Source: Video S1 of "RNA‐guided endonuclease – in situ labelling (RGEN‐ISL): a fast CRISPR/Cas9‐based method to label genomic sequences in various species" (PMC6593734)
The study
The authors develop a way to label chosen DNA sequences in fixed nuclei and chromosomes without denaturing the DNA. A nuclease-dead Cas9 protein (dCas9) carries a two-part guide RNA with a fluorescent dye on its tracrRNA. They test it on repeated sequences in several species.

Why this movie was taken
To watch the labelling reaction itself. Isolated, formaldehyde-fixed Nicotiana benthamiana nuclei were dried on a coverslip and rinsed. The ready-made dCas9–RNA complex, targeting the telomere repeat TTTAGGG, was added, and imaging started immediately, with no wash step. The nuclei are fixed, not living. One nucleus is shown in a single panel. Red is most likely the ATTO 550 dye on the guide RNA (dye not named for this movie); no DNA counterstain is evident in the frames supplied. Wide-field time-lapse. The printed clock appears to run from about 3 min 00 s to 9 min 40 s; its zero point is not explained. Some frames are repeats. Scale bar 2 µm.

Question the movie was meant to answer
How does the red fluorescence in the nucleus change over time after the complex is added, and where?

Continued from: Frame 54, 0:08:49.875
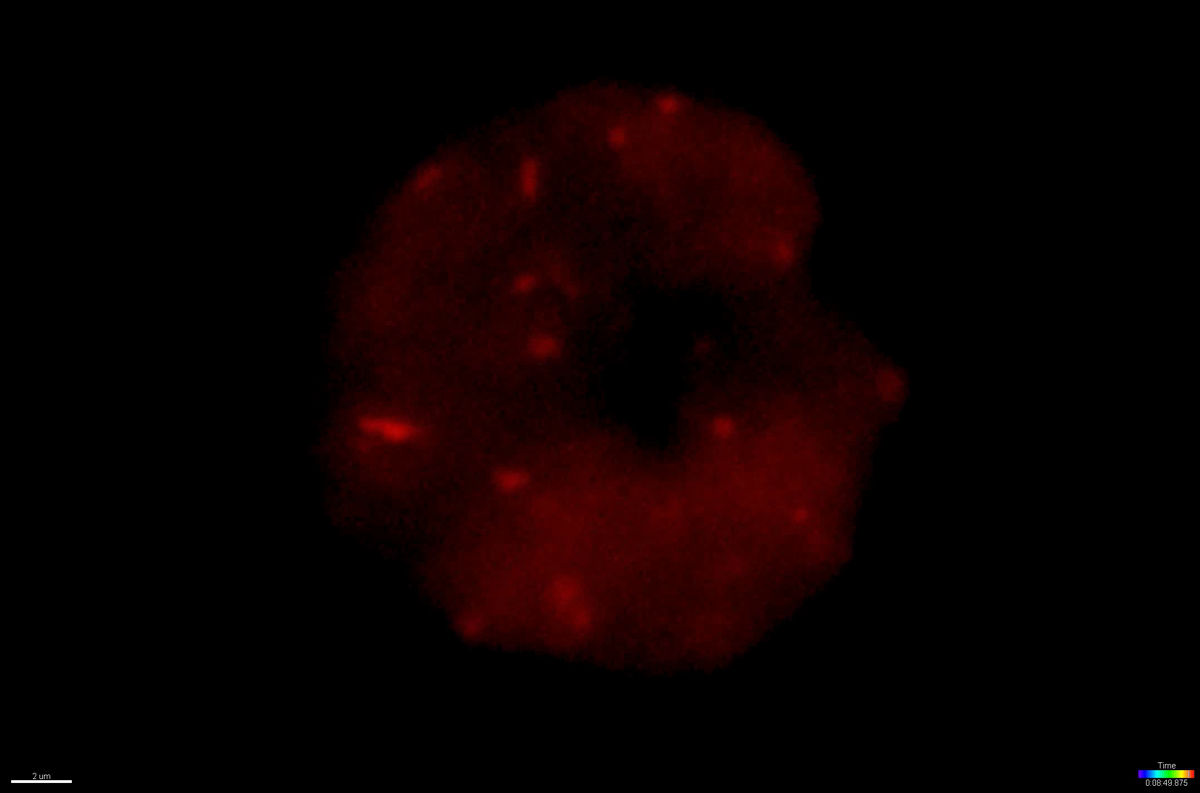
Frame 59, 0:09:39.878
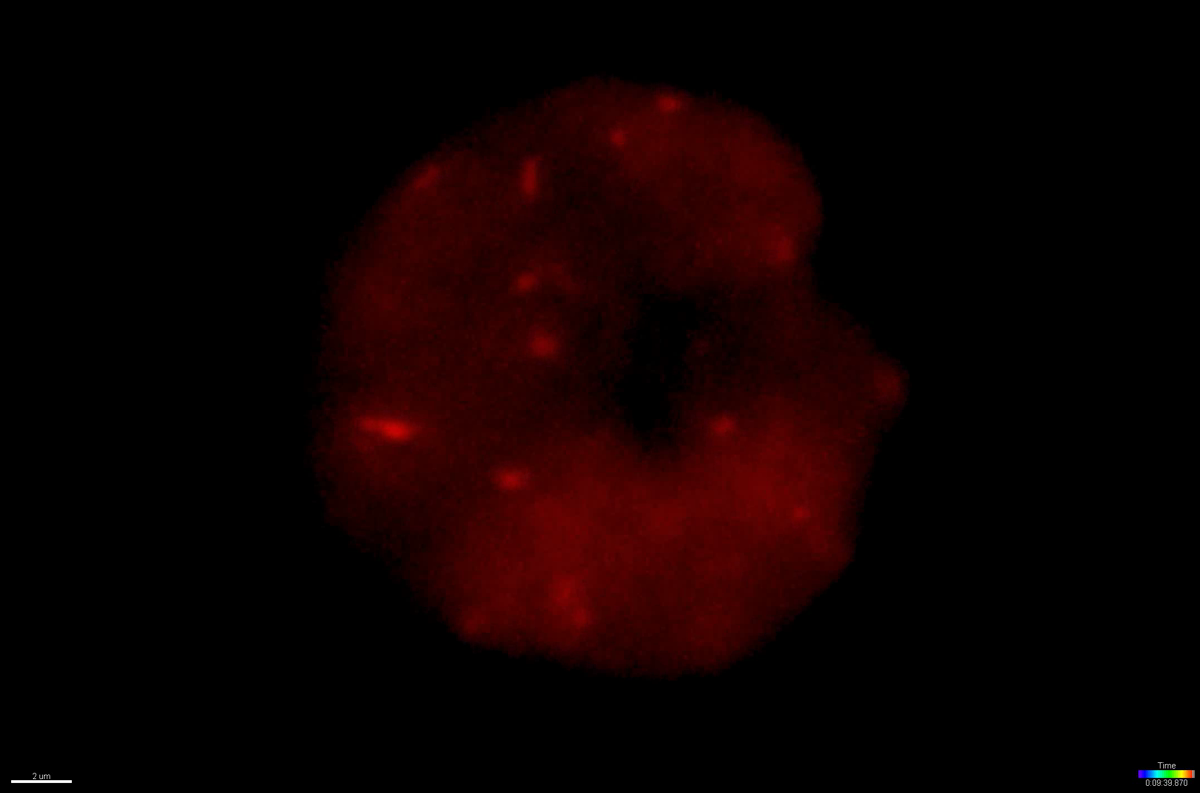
The fixed nucleus is still taking up probe on bulk chromatin at the end of the movie, while its telomeres hold the same positions without clear brightening above the haze. Haze deepens, most clearly in the broad band and along the rim by the elongated focus; total signal rises by nearly a third in these 50 seconds, with no sign of levelling off. The focus at the broad band's outer corner is now hard to pick out, and rising haze explains only part of that: it is dimmer in total than at its best near 3:30, so it has probably lost signal from bound probe, most likely by bleaching, though slight defocus may add. The elongated focus and the interior foci still stand out about as much as before.

The dark core narrows to about 2 by 5 µm, and the tiny spot at its edge loses contrast as signal rises around it, so its identity as a telomere stays uncertain. A small DNA-poor region remains possible.

Over the recorded period, the earliest foci peaked first and then faded, later ones filled and held, whereas weak, probably nonspecific binding kept rising in the unwashed probe after a pause of about a minute. Out-of-focus light may add to it, but the dark surroundings argue against free probe alone. A wash might restore contrast; this movie does not test that.

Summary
A dCas9–guide RNA complex enters a fixed, crosslinked nucleus and probably pairs with TTTAGGG repeats in undenatured telomeric DNA. Each repeat array can hold many dye-carrying complexes, so a telomere, or a cluster of them, appears as a focus. Nothing is visible at clock zero; two rim foci appear at about 0:30, eight foci by 1:30 and about thirteen by 3:00. Interior foci come last, and four are clear by 4:40. The foci then diverge: the two earliest lose roughly 60% of their contrast by the end, other rim foci lose less or none, and the elongated rim focus and interior foci hold. Early sites probably fill and then bleach faster than bound probe is replaced, while later sites are still adding complexes.

Signal between the foci follows a different course. Patches appear from about 2:00, merge into a broad band by 4:40, pause for about a minute, outline almost the whole nucleus by 8:00 and keep rising to 9:40, leaving a small dark core. This probably reflects weak, nonspecific binding to chromatin from unwashed probe, with some out-of-focus light. The foci keep their relative positions to within about 0.3 µm, as crosslinking predicts, so the changes report probe binding, not telomere movement.

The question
Signal appears first at discrete, mostly peripheral foci, from about 0:30, and most of these gain little above the haze after about 4:40. Diffuse nuclear signal then dominates the increase, spreading unevenly until many foci lose contrast, while the surroundings stay dark. The frames from 0:00 to 3:00 show foci appearing one by one, those at 3:00 and 4:40 spreading haze, and those at 6:20, 8:00 and 9:40 haze rising around foci that stay in place.

The movie answers where and when visible signal changes, but only partly explains why. The display's black level hides the faintest signal, so true onset and any rise in free probe are missed. One nucleus, no DNA stain, no control guide and no bleaching correction leave telomere identity, saturation and nonspecific binding as inferences.

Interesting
1. About fifteen foci are far fewer than the 76 chromosome ends expected before replication, and some are elongated, the longest about 1.1 by 0.5 µm at half height. FISH in *N. benthamiana* leaf nuclei resolved on average 35 to 53 telomere signals, and live dCas9 imaging about 22 (PMC5599988), so clustering and missed sites are both likely; drying may have stretched long arrays. Three-dimensional imaging with telomere FISH and a subtelomeric marker could test this.

2. The two foci that appear first also fade most, whereas the elongated rim focus and the interior foci keep their contrast under the same light. In live *N. benthamiana*, telomere-bound dCas9 showed no recovery for 30 minutes after bleaching (PMC5599988), so bleaching of full sites is the likelier cause, with local focus change as an alternative. Confidence is moderate. Repeating the movie with fewer exposures, and on several focal planes, would separate these.

3. A central region fills last, leaving a dark core about 2 by 5 µm, with several foci nearby. It could be a nucleolus with neighbouring telomeres, or thin, poorly accessible chromatin. In live cells dCas9 fused to GFP labelled nucleoli nonspecifically, but aptamer-tagged versions did not (PMC7468473), so a nucleolus could look dark or bright with this probe. Confidence is low because the outline is irregular and depends on the display threshold. DNA staining plus fibrillarin labelling would distinguish these.

